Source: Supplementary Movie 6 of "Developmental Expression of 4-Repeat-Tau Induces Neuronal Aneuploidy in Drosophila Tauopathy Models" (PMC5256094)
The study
The authors express human Tau isoforms, with three (3R) or four (4R) microtubule-binding repeats, in Drosophila at different life stages, and examine adult tissues and dividing cells of the developing nervous system.

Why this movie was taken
It is part of the live imaging of cell division, and follows centrosomes and DNA together. It shows living brain tissue dissected from a third-instar larva, with human 2N4R Tau driven by the panneuronal driver Elav-Gal4 (Elav>hTau2N4R). The legend identifies the filmed cell as a ganglion mother cell. Green is CNN:GFP (tagged centrosomin, marking centrosomes); red is Histone:RFP (DNA). Movie 5 is the control without Tau. Single panel, inverted confocal microscope; several cells may be in view, and the cell of interest is not marked in the two frames seen. The printed clock runs from 0.00 to 48.18 min over 147 frames, so about 20 s per frame. Scale bar 5 µm.

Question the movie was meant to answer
Where are the centrosomes relative to each other and to the DNA over time in a dividing cell that expresses 4R-Tau?

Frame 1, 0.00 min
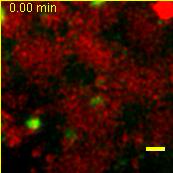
A dividing brain cell has to place two centrosomes on opposite sides of its chromosomes. CNN builds the pericentriolar scaffold that nucleates microtubules; as mitosis approaches, centrosomes normally recruit more CNN, and motors such as dynein and kinesin-5 drive them apart around the nucleus. After the nuclear envelope breaks down, the spindle captures and aligns the condensed chromosomes, then separates them. A ganglion mother cell usually does this once, producing two neurons or glia. Human 2N4R Tau binds and stabilises microtubules, so excess Tau could plausibly disturb motor traffic, centrosome positioning or spindle assembly; in fly wing discs, excess human Tau inhibits kinesin-5 and leaves centrosomes unseparated (PMC4833329). This movie tests centrosome positioning in living tissue.

At the start, most nuclei look interphase-like, with histone spread diffusely and no chromosome plate. Near the centre, two weak CNN foci lie about 12 µm apart on either side of a broad area of uncondensed chromatin. They could be the separated centrosomes of one cell before mitosis, but no membrane marker confirms this. The control cell of Movie 5 starts with its pair 9–10 µm apart on the same printed scale, so the spacing is not abnormal; the bar may overstate true sizes, because a ganglion mother cell spindle in Movie 1 measures only about 4 µm on its own bar, against about 16 µm in Movie 5. A neighbouring centrosome carries much more CNN, which may mean it is more mature or simply better in focus. One compact, intensely histone-labelled mass at the edge could be mitotic or dying. Nothing yet shows a Tau effect.

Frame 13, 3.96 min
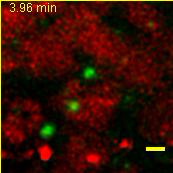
The central cell appears to be in late interphase or early prophase: its centrosomes probably gain CNN while its chromatin stays nuclear. CNN signal at least doubles at the focus above the nucleus and roughly triples at the one on its flank, which still ends slightly weaker. This fits pericentriolar recruitment, though much of the upper gain comes within the first minute or so, and movement into focus would also brighten both. Histone is slightly coarser, perhaps early condensation, but there is no plate.

These two centrosomes stay about 10–11 µm apart, so they are not separating further. Both shift the same way by about 7 µm, much more than the surrounding nuclei, which drift by about 2 µm; one ends beyond the nucleus and the other against its side, closer to a right angle than opposite poles. The neighbouring CNN-rich centrosome comes within about 7 µm of the flank focus, then moves away, so the pairing remains uncertain. Tau could alter microtubule pulling, but this displacement alone does not show it.

The compact histone masses appear, reshape and vanish within about 40 s, making mitotic chromosomes unlikely; they are probably mobile dead-cell fragments, possibly carried by phagocytes.

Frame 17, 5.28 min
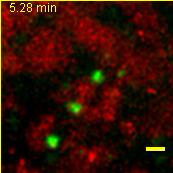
The central nucleus probably continues into prophase: its chromatin gathers into coarser, lobed clumps around a histone-poor centre, while both neighbouring centrosomes keep strong CNN scaffolds. The clear centre may be the nucleolus, which excludes histone, so a shift in focal depth could produce part of this pattern. There is no chromosome plate, so the cell has not reached metaphase.

The centrosomes above and on the flank of the nucleus stay about 10 µm apart and still do not face each other across the DNA. The flank centrosome now nearly matches the upper one in CNN, consistent with the two maturing together. A weaker CNN focus emerges gradually beyond the nucleus's upper far side; it may be another cell's centrosome entering focus or a further candidate partner, so an extra centrosome cannot be inferred.

The neighbouring CNN-rich centrosome drifts away to about 10–11 µm from the flank focus, beside a histone patch that could be its own nucleus. A Tau effect remains unproven.

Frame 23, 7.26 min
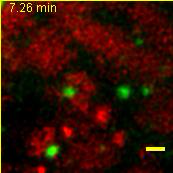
The upper centrosome slides around and then away from the central nucleus while the flank centrosome stays against its chromatin, so their separation grows from about 10 to 14 µm, mostly by movement of the upper one. At 5.94 min the two lie on either side of the chromatin, closer to opposite poles than before. Surrounding nuclei shift by less than 1 µm, so broad tissue drift is not the cause, and motor-driven separation is likely. The weaker neighbouring CNN focus travels the same way, however, and stays within about 4–6 µm of the upper centrosome. These two may therefore be a pair, or be carried by the same local flow, which leaves the pairing of the upper and flank centrosomes uncertain.

The central chromatin resolves into a coarse remnant beside the flank centrosome and a separate mass that becomes compact and strongly histone-labelled. This is not convincing anaphase: no metaphase plate preceded it, and the masses do not lie in line between the two centrosomes. The mass grows out of a clump already in the condensing nucleus, which fits chromosomes gathering as prophase ends; overlapping nuclei changing focus, or a condensing dying nucleus, remain possible.

A small histone body slides past the lower centrosome, which keeps its CNN and its own coarse chromatin; the body is probably mobile debris.

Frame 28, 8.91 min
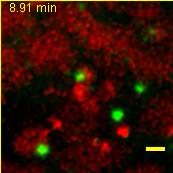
The central cell now looks more like one cell turning the axis between its two centrosomes. The former upper centrosome moves about 6 µm down past the chromatin while the flank centrosome climbs about 5 µm the other way. Their line swings by roughly 45°, yet they stay about 14–16 µm apart. Opposed movements cannot come from simple tissue drift, so microtubule motors pulling from the cortex, or spindle forces, are probably turning them. The weaker CNN focus hardly moves, and its gap from the former upper centrosome widens from about 6 to 9 µm, so my earlier idea that these two were a pair now looks less likely.

The compact histone mass loosens into coarse clumps that lie between the two centrosomes, which argues against a dying nucleus, although changing focus may contribute. These clumps stay irregular, most strongly labelled beside the flank centrosome, and form no plate. Late prophase or prometaphase is possible, but spindle assembly and any Tau effect remain unproven.

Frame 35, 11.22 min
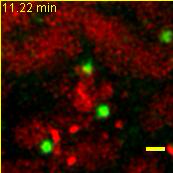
The two candidate centrosomes keep turning their axis, now by about 25°, but they also draw closer, from about 14 to 12 µm. The lower one does most of this, travelling about 4 µm toward the chromatin, partly in a quick first step, while the neighbouring lower cell's centrosome barely shifts. Local pulling or pushing by microtubules is therefore more likely than tissue drift. The upper one wavers and ends about 3 µm from where it started, about half of which the surrounding nuclei share as drift.

The histone clumps spread, then regather next to the lower centrosome, as if that centrosome and the DNA were coming together. The resulting mass lies to one side of the centrosome axis and stretches roughly along it, whereas a metaphase plate would cross it. Prometaphase is possible, but chromosome attachment cannot be seen and focus may contribute.

The weaker CNN focus fades almost in place within about a minute, probably leaving the focal plane, so its ownership remains unknown. The lower centrosome keeps more CNN than the upper; depth could explain this, and no Tau effect is established.

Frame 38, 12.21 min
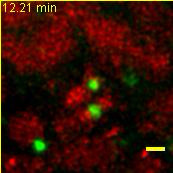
The central cell appears to be pulling its two candidate centrosomes together rather than holding them apart. Their separation falls steadily from about 12 to 7 µm in one minute, mainly as the upper one travels nearly 5 µm toward the chromatin. The lower one shifts about 2 µm sideways, much like the neighbouring cell's centrosome, so that part may be drift. Weak outward forces or inward microtubule pulling could do this, but tilting of the pair in depth would also shorten the projected distance.

The histone mass breaks into clumps on both sides of the centrosome axis, with another beside the lower centrosome. This could be a loose prometaphase belt around a forming spindle, which fits better than the earlier one-sided mass, but there is still no compact plate. CNN stays strong at both centrosomes, though less concentrated at the lower one, perhaps through focus.

A faint CNN focus reappears about 10 µm from the upper centrosome; its owner is unknown. Tau-stabilised microtubules might upset the force balance, but that remains a guess.

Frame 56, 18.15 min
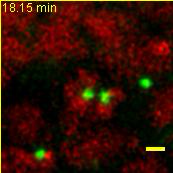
The central cell seems unable to keep its two candidate spindle poles apart. Their separation swings between about 6 and 10.5 µm, with two brief dips to about 4 µm at 12.54 and 15.84 min, then falls to about 3.5–4.5 µm, so the steady inward pull I described earlier was one phase of a back-and-forth movement. Their axis also turns in bursts, by roughly 35° in the first minute and 50° in the last. The neighbouring lower centrosome moves much less, so local microtubule forces are likely. Tilting in depth could shorten some distances: the control cell in Movie 5 also shows one dip to about 4 µm, for a single 20 s step in prophase, but its poles then reach about 16 µm and stay apart until anaphase.

Histone clumps stay beside the upper centrosome and straddle the lower one, ending as lobes around the close pair. This resembles prometaphase chromosomes around a poorly separated or collapsed spindle, more than a belt between two poles. Two overlapping cells remain possible. There is still no plate or anaphase; Tau could be disturbing the force balance, but two single cells cannot show that.

The faint third CNN focus strengthens and persists about 10–15 µm from the upper centrosome, through recruitment or focus; its owner is unknown.

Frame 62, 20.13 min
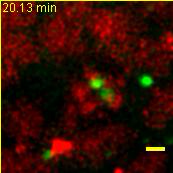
The central cell still fails to hold its two centrosomes apart, but its spindle machinery remains active: the close pair rocks as a unit. Their axis turns by about 80° in the first minute, pauses, swings most of the way back within 20 s, then turns again. Their separation widens briefly to about 6 µm, drops to about 2 µm and ends between 3 and 4 µm. The third CNN focus barely moves, and nor do the surrounding nuclei, so drift cannot explain this; unbalanced microtubule pulling or pushing probably does, though tilt in depth may contribute.

Histone clumps now surround much of the pair, resembling chromosomes arranged around a nearly monopolar or collapsed spindle, with no plate or anaphase. Loss of outward motor force could produce this, and Tau interference is one possible cause: excess human Tau inhibits the fly kinesin-5 Klp61F in wing discs and gives monopolar spindles in larval neuroblasts (PMC4833329). CNN is weaker and more spread out at the lower centrosome, perhaps through focus.

Beside the lower neighbouring cell, intense histone material arrives as streaks and bunches into a changing mass within a minute, too fast for condensing chromosomes. It is probably dead-cell material, or a mobile phagocyte carrying it.

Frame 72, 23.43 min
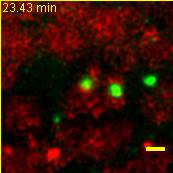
The central cell now drives its two centrosomes apart again, so the near-monopolar arrangement was not a permanent collapse. The pair stays close for over two minutes, at about 2.5–5.5 µm, while its axis swings. Within the last 40 s it widens from roughly 4.5 to 8 µm, with each centrosome moving outward by about 2 µm. The third CNN focus shifts much less, so outward spindle motors or cortical pulling probably act here. The lower centrosome also regains a compact, strong CNN signal, perhaps by tilting back into focus, which could add to the apparent separation.

The histone clumps do not align between the poles: they wrap the lower centrosome, flank the upper one and arc to one side. Prometaphase with unaligned chromosomes fits best; a Tau cause remains unproven.

The lower neighbouring centrosome seems to travel about 8 µm toward the central cell, past the reshaping histone mass, though it is now so faint that a different focus could have replaced it. Its pairing with nearby chromatin is now doubtful, and it no longer serves as a drift reference.

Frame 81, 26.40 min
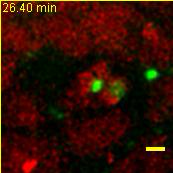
The central cell again fails to keep its two candidate poles apart. Its centrosomes separate from about 8 to 10 µm in the first minute, then come within about 7 µm over the next 40 s and stay roughly 5–7 µm apart. The third CNN focus shifts only 1–2 µm, so drift cannot account for this. Outward motor forces probably act without a spindle stable enough to hold the gain, though tilt in depth could exaggerate the fall. The control cell in Movie 5 holds its gain: its poles reach about 13–16 µm by 5–7 min and stay there until anaphase.

The lower centrosome's CNN becomes weak and spread out during the retreat, while its partner's stays compact. Scaffold shedding at mitotic exit is an unlikely reason, because there has been no anaphase, this centrosome faded and recovered earlier, and both control centrosomes still carry compact CNN 7 min after anaphase. Loss of focus is likelier.

Histone forms a crescent on the lower centrosome's inner side, then clumps around it and beside the upper one. Without a plate, this still fits prolonged prometaphase, perhaps held by the spindle checkpoint. Tau-altered microtubules could contribute, but one cell of each kind cannot settle that.

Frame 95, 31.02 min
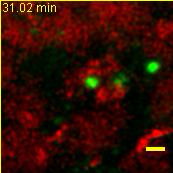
The central cell still does not turn its two candidate centrosomes into stable spindle poles. They stay mostly 5–6.5 µm apart for roughly four minutes, then reach about 7 µm in the last 40 s, mainly as the weaker centrosome moves to the outer edge of the chromatin. Outward motors probably still push, although the poorly defined weak signal makes that last gain uncertain.

That centrosome stays diffuse in CNN throughout while its partner stays compact. This is longer than its earlier fading, so a loosened or fragmented scaffold deserves more weight, though it could simply sit deeper.

The histone clumps become more distinct, arching over the strong centrosome and bunching below the gap between the two, with no plate. More than 20 min of unaligned clumps is long: the control cell in Movie 5 goes from a condensed ring to anaphase in about 6 min, and wild-type larval neuroblasts take about 9 min from envelope breakdown to anaphase (PMC5155540), so checkpoint delay is plausible. The third focus stays compact, about 9–10 µm from the weak centrosome, near a separate diffuse nucleus, so it more simply belongs to that neighbour than to this cell.

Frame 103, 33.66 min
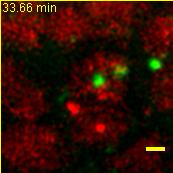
The central cell keeps tugging on its two candidate poles without settling into a bipolar spindle. Its centrosomes first come within about 5 µm, widen to about 8.5 µm, then lose roughly 2 µm in the final 20 s as the stronger one jumps toward its partner. Their axis swings by about 25° one way and 30° back. The third CNN focus wanders 1–2 µm and does not share these turns, so local microtubule forces remain the likely cause, with tilt in depth contributing.

The weaker centrosome regains a compact, bright CNN signal for about a minute, then blurs again within 20 s. That is quick for rebuilding and dismantling a scaffold, so the fragmentation I gave more weight to now looks less likely than movement through focus.

Histone clumps still surround both centrosomes with no plate, fitting continued prometaphase delay. Intense histone bodies stretch and regroup along this cell's border with the lower nucleus; they are probably phagocytosed debris, not stray chromosomes. A Tau cause is still unproven.

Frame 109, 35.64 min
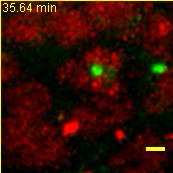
The central cell keeps rotating its candidate spindle axis, then brings the two CNN foci close together again, so it still holds no stable bipolar arrangement. The axis turns steadily by about 45° in 80 s while the foci stay 6–7 µm apart, then recoils slightly. In the last 20 s their separation falls to about 3.5 µm. The third CNN focus shifts only 1–2 µm, so microtubule forces inside this cell probably drive the turning.

The weaker centrosome brightens briefly, then almost disappears as the gap closes, which suggests it is tilting out of the focal plane beneath its partner. Histone clumps now form a broken rosette around the pair. Chromosomes surrounding a collapsed, nearly monopolar spindle would look like this, but so would a prometaphase ring seen along its axis, which I should have weighed more heavily earlier. Chromatin has still not separated, so mitotic delay fits; Tau remains only a possible cause.

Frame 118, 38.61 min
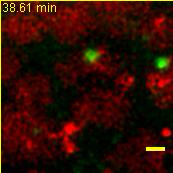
The central cell is probably entering anaphase after its long delay. The rosette first gathers into one lumpy mass below the visible centrosome at 37.62 min. Within about a minute a histone-poor gap opens, leaving some chromatin beside the centrosome and a clump about 10 µm away. Over the last 1.5 min the centrosome also moves outward by roughly 4–5 µm, several times more than the surrounding nuclei drift. In the control cell of Movie 5 the two sets lie about 9 µm apart when they first split, and they too start from a loose clumped group rather than a tight plate, so the missing plate does not argue against anaphase here. The two parts are faint and unequal, so uneven segregation, or one set partly outside the focal plane, remains possible.

The weaker partner has faded from view and the stronger centrosome loses some CNN intensity. Both control centrosomes keep their CNN through anaphase, so tilting in depth is more likely than scaffold shedding.

Coarse histone clumps also emerge beside the third focus, now about 18 µm away. They probably belong to its own nucleus, which makes it unlikely to be an extra centrosome of this cell. A Tau effect remains unproven.

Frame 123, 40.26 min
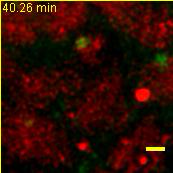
The central cell carries a small chromatin mass outward with its visible centrosome, which fits anaphase, with one pole collecting its set of chromosomes. The centrosome moves about 5 µm away from the cell's middle, mostly in the first 40 s, while nearby nuclei drift by only 1–2 µm, and the histone clumps on its inner side draw into a compact mass that follows. At 39.93 min this mass trails finger-like strands away from the centrosome, as chromosome arms do in anaphase. Its opposite clump fades within a minute, so the matching daughter set is not followed; in the control both sets stay bright and equal, and here the second probably leaves the focal plane, though a smaller or scattered set cannot be excluded.

The third centrosome dims first and the central one at the end. Control centrosomes keep their CNN at this stage, so both probably sink out of focus rather than shed scaffold. They are now about 21 µm apart, each with chromatin nearby, but they are unlikely to be sister poles: the third one already sat beside its own nucleus while both of this cell's centrosomes were in view.

The round histone body appearing within 20 s is probably dead-cell material. A Tau effect remains unproven.

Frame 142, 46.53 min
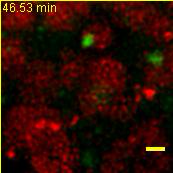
The central cell's visible chromatin now looks like a nucleus re-forming after mitosis. The small mass that followed the centrosome outward becomes a rounded outline with a paler centre by 43.56 min, then an evenly diffuse nucleus about 6–7 µm across by the end. This fits decondensation inside a new nuclear envelope, as in the control, where each daughter grows from about 6 to 8 µm on the same printed scale over four minutes. No matching daughter can be identified, so equal segregation remains unconfirmed.

The centrosome stays against this nucleus, sliding about 3 µm inward and then back. Its CNN dips near 41 min and then recovers fully, so the dimming was not lasting scaffold loss. In the control both daughters also keep a compact CNN focus for at least 7 min after anaphase, so retention here is not a sign of a Tau effect.

The third centrosome flickers between bright and faint, partly in step with the central one as a shared change of focus would make it, and lies about 17–19 µm away. The broad granular nucleus below and between the two occupies the place of the interphase nucleus that lay under this cell throughout its mitosis, so it is most simply that neighbour and not a sister, although an overlapping daughter cannot be excluded. Whether Tau caused the delay remains unproven.

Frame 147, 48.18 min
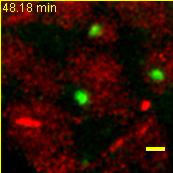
The field ends in an interphase-like state: three CNN-rich centrosomes each sit beside diffuse chromatin, with no plate or separating sets. The new one first appears as a faint blur over the broad granular nucleus, then brightens and tightens within about 1.5 min while sliding roughly 4–5 µm to that nucleus's flank. A centrosome moving around the nuclear envelope into focus explains this more simply than CNN recruitment, though both may occur. It could be this nucleus's own centrosome or the lost weaker partner; it now lies about 18 µm from the central cell's centrosome.

That centrosome moves about 3 µm but stays against its small decondensed nucleus, supporting mitotic exit. The right-hand neighbour's centrosome, my earlier "third focus", regains compact CNN, so its dimming was not lasting scaffold loss.

The intense histone body splits, merges and flattens within 20 s steps, as mobile debris would. Unlike the control cell of Movie 5, which ends with two equal daughter nuclei, each with its own centrosome, only one daughter can be identified here. The movie shows unstable centrosome separation and a delayed division; equal segregation and a Tau cause remain unproven from one cell of each kind.

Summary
A dividing brain cell must hold two centrosomes on opposite sides of its chromosomes, using motors and microtubules that Tau can affect. Here the central cell repeatedly separates its centrosomes but does not keep them apart. Chromatin coarsened by about 5 min, and by 8.91 min two CNN-rich centrosomes, probably this cell's, lay about 14 µm apart with histone clumps between them. They closed to 7 µm (12.21 min), swung between 4 and 10.5 µm, stayed at 2–6 µm from about 18 to 23 min, reopened to 8–10.5 µm (23–25 min), and closed again to 3.5 µm (35.64 min), their axis turning repeatedly. Surrounding nuclei drifted far less, so local forces probably acted, though tilt in depth contributed. Clumped chromosomes surrounded the pair, resembling prolonged prometaphase. At about 38 min the chromatin split, probably in anaphase: one small mass moved outward with a centrosome and became a diffuse nucleus by 46.5 min, while the opposite clump faded from view. From coarse ring to split took about 33 min, against about 6 min in the control (Movie 5). Small, intense histone bodies nearby were probably debris.

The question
The centrosomes go through cycles of separation and collapse before the chromosomes separate (14 µm at 8.91 min, about 2–4 µm near 20 min, 10.5 µm near 25 min, 3.5 µm at 35.64 min). DNA lay between them early, wrapped around both at 23.43 min, and formed a broken rosette around the close pair at 35.64 min. In the control the poles dip to 4 µm for one 20 s step in prophase, then reach 13–16 µm, stay opposite with the DNA between them, and pull out two equal sets. Distances follow the printed bar, which disagrees with Movie 1 and may overstate true size; the comparison with Movie 5, printed to the same scale, holds if that shared scale is consistent. Pairing is inferred, because no membrane is marked, one centrosome fades repeatedly and depth is missing. The contrast fits a 4R-Tau effect, but it rests on one cell of each kind.

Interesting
1. The split came about 2 min after the centrosomes were last seen close together (35.64 to about 38 min). Either a bipolar spindle formed out of view or the checkpoint gave way without one. Only one daughter set was followed, and the broad nucleus nearby is probably a neighbour present throughout, so equal segregation is unknown. Confidence is moderate for anaphase, low for its cause. Imaging a checkpoint protein such as Mad2 with histone in 3D would test it.

2. The close pair swung as a unit, up to 80° in a minute (18–20 min). Astral microtubules may be pulling on the cortex without enough outward force between the poles. Excess human Tau inhibits kinesin-5 (Klp61F) in fly wing discs and gives monopolar spindles in larval neuroblasts (PMC4833329), so weak outward sliding is a reasonable guess. Confidence is moderate for rotation, low for mechanism. Imaging tubulin in 3D and raising Klp61F in Tau-expressing cells would test it.

3. CNN stayed compact beside interphase-like nuclei (46.5–48.18 min). Both control daughters also keep a compact CNN focus for at least 7 min after anaphase, so this is probably normal for these cells or for overexpressed CNN:GFP, not a failure caused by Tau. Confidence is moderate. Endogenously tagged CNN and γ-tubulin, followed through mitotic exit, would separate cell type from overexpression.

